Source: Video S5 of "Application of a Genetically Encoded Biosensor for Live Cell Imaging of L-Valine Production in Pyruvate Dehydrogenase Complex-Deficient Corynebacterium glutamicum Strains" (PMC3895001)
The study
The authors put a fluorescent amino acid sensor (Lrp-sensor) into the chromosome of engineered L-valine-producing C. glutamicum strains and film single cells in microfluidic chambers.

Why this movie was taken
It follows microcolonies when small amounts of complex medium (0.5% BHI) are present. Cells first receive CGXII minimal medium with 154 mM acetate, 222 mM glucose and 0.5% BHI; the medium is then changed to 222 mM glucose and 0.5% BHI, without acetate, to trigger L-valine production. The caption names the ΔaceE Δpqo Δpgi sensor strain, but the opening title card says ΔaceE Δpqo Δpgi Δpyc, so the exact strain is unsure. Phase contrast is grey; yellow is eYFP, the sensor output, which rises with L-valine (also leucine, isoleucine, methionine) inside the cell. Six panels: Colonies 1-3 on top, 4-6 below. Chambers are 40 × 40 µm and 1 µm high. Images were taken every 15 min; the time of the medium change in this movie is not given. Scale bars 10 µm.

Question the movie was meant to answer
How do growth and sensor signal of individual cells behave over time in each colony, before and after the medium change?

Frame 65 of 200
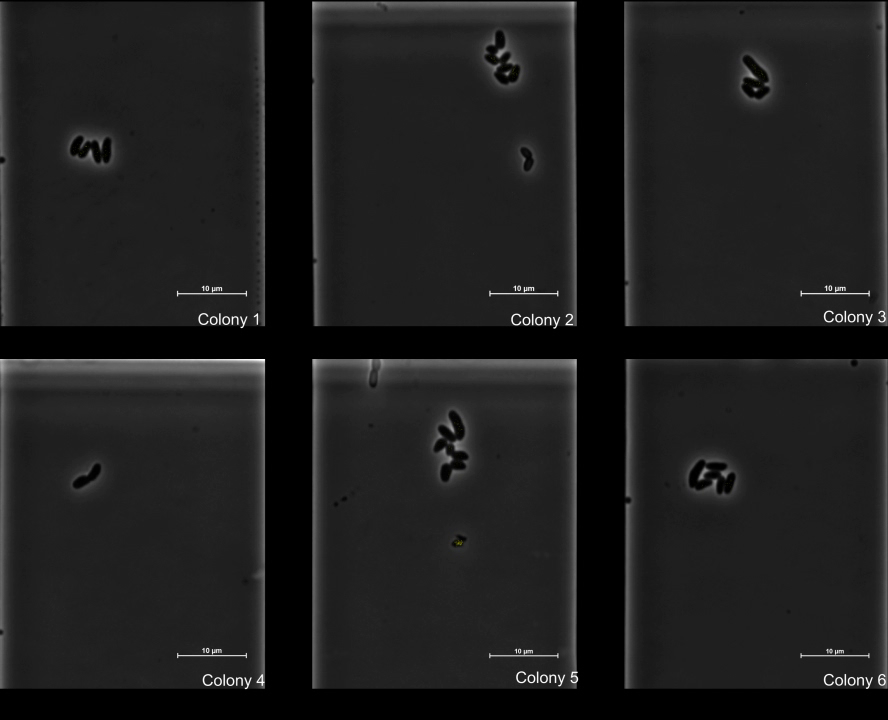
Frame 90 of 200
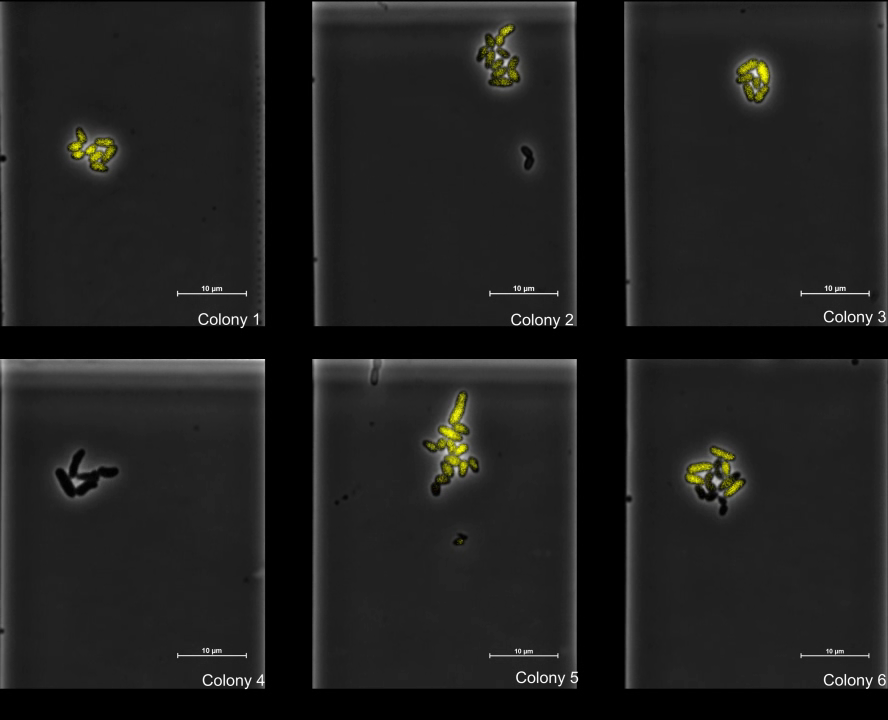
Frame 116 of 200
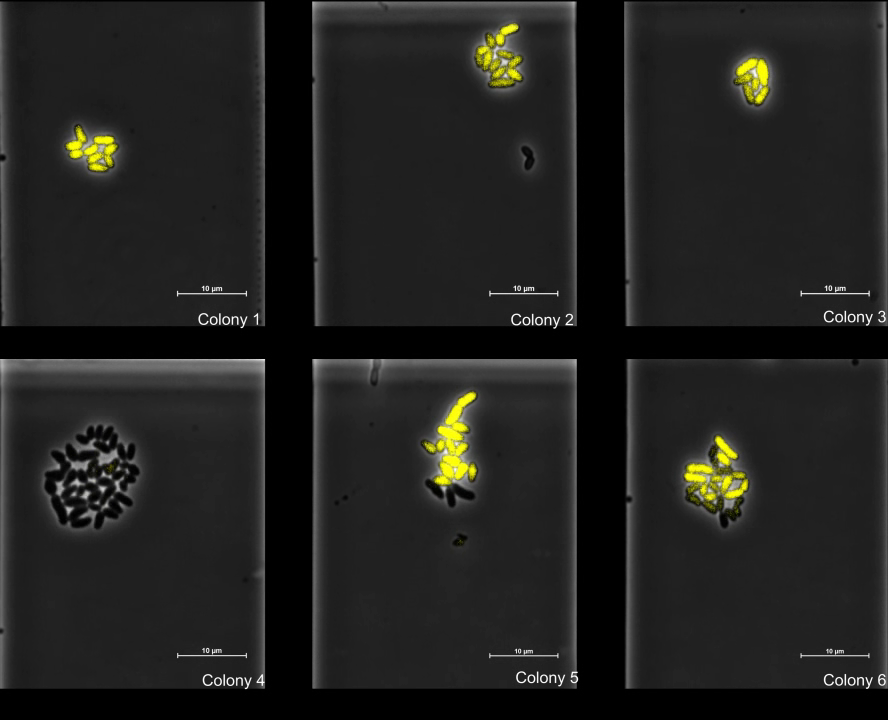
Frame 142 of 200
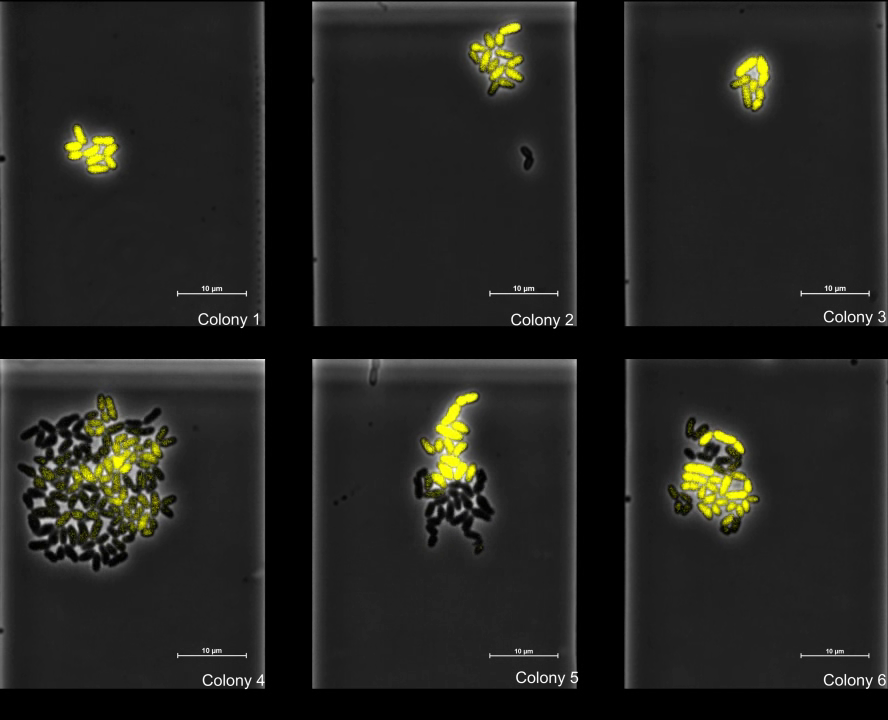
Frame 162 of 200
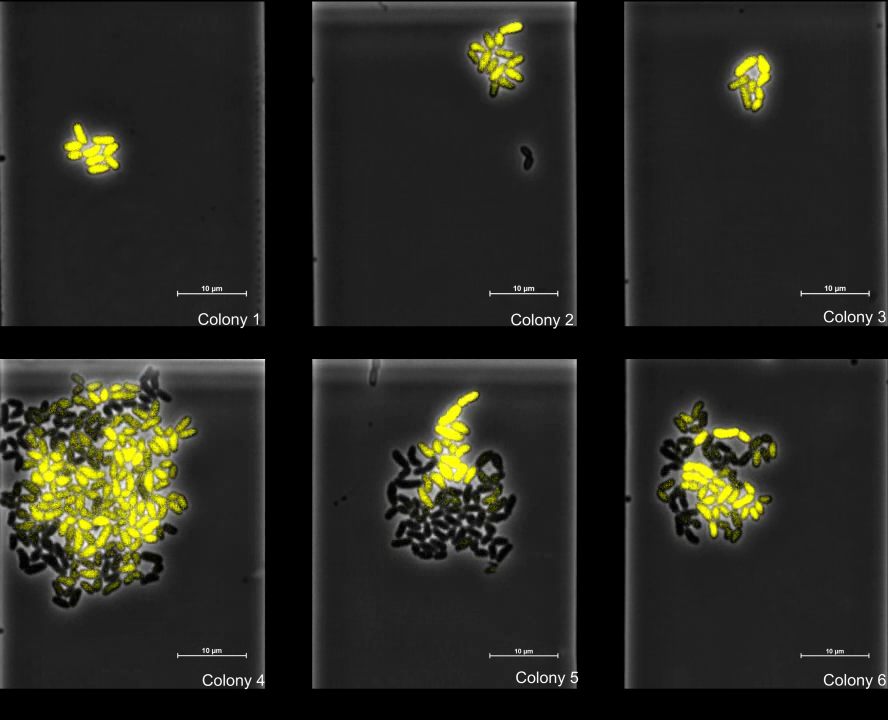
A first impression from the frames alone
A dark, fast-growing lineage descends from a cell that had already begun to switch on the sensor. Seen: around frames 80-86 essentially all colony 5 cells carry some eYFP, including those at the lower end. By 90-97 the lowest cell has dimmed while its siblings brighten, and by 109-116 it has given several dark rods that reach nearly 30 cells by 142. Inference: early Lrp activation does not commit a cell to production. A cell can leave the state, cut expression and dilute eYFP by growth. Some colony 6 cells may do the same. A reversible exit fits a bistable metabolic state better than a one-way switch. Without lineage tracing it remains possible that the founder of the dark clone was always the weakest cell.

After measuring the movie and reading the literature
Faintly glowing cell dims and founds dark clone
In 2 of 6 filmed bacterial colonies, one lineage that had begun to glow with the amino-acid sensor kept dividing and faded to dark; the authors had already plotted such a rise and fall, so weak early glow does not commit a cell, but whether the cells actually stopped making valine was not tested.

What could not be tested comes first: the overlays hold no raw intensities, there is no destabilised reporter, and valine was not measured. Promoter shut-off and the cause of the fading are therefore inference.

The event itself is real, and I count it in 2 lineages, in 2 of 6 colonies. In colony 5 the lowest cell joins its siblings in turning faintly yellow: its index rises from 1 at frame 68 to about 30 at frame 84, with background at zero. It then divides. The inner daughter reaches about 200 by frame 110; the outer one falls to 12, then to zero by frame 96, and founds about 20 dark cells by frame 142, doubling roughly every two hours. The founder's half was above background before division, so the refutation test fails, but it was the weaker half of one of the weakest cells. In colony 6, which I first wrongly dismissed, a left-hand lineage is clearly yellow at frames 120-132 (40-59), fades through 16-29 at frames 144-148 and yields black cells by frames 156-162, while one branch brightens again.

Did these cells leave production? For colony 5 the authors' own data qualify that idea. Fig S1B is this colony, and division times suggest that Fig S3B is this lineage. There eYFP was already rising in acetate, peaked near 29, and was still about 23 at 8.5 h, when dilution alone would have left 10-12; only later does one branch match pure dilution. The movie exaggerates the early fall, although agreement between movie and plot is only moderate (Pearson 0.83, Spearman 0.67, n=9) and no single display floor explains it. The peak is far below producers' 75-105. I read this as low activation that did not develop. Colony 6 is closer to the reader's proposal: signal falls about fourfold as area grows about fourfold, as near-pure dilution would give, though the box is crude and I did not segment the lineage.

Elsewhere the support is limited. By pixels it repeats in 0 of 4 other movies; S4 shows a dark dividing lineage with only specks, but Fig 5C plots its kind rising to about 12 and falling to about 1. Sampled frames of S1 and S2, without BHI, show no such clone.

The paper describes bistability, opposite sister fates and delayed switching, and plots the rise and fall, without discussing reversibility. What remains is a second example and the modest point that weak early sensor signal does not predict production in these two lineages.

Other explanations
1. Reversible exit from a committed valine-producing state (about 15%). For: colony 6's lineage was clearly yellow (40-59) before fading, with loss near dilution. Against: colony 5's peak (29 a.u.) is far below the 75-105 of producers, the signal was already rising in acetate, synthesis continued about 3 h after its peak, and the lineage kept dividing. Valine not measured. 2. Founder always at background (refutation test): rejected in colony 5, 15-21 v 0. That it was one of the weakest cells is correct. 3. Purely display: the abruptness in colony 5 largely is, but plotted intensities also fall (S3B, Fig 5C), and colony 6 fades gradually over about 3-4 h. 4. Bleaching or focus: siblings in the same images brighten; rejected. 5. Bleed from bright neighbours: founder dims as neighbours brighten; rejected for the fall, may add to early signal. In colony 6, moving away from the bright block could contribute some of the fall. 6. Leaky cell (paper's type IV, Fig 4B, fades within about 45 min): rejected, as these lineages divide repeatedly. 7. Mutant: not tested; less likely because some descendants turn yellow again.

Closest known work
Nearest, opened: PMC3895001 (the source itself): plots the same rise-and-fall, for very probably the same colony 5 lineage and for a delta-aceE lineage. Left as new: a second example in colony 6, and the explicit statement that early signal is not commitment. Next, opened in passages: PMC4299493, E. coli splits into stable growing and non-growing cells after a glucose-to-gluconeogenic shift; same kind of split, but no product sensor and no inter-phenotype switching seen on the new carbon source. Search hits not opened: PMC8534289, PMC13622002. Five searches returned no other paper on this sensor rise-and-fall.

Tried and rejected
My first draft said colony 6 did not repeat the event; later frames show that it does, so this is withdrawn. Colony 2 inert-cell control returned no pixels and my debris box missed the particle; neither is used. S4 ROI on the dark founder read about 0. A single fixed display floor was tried and does not fit all nine points. The object count over-splits early frames, so area is used for growth. Colony 4's dark cells were inspected but not traced.

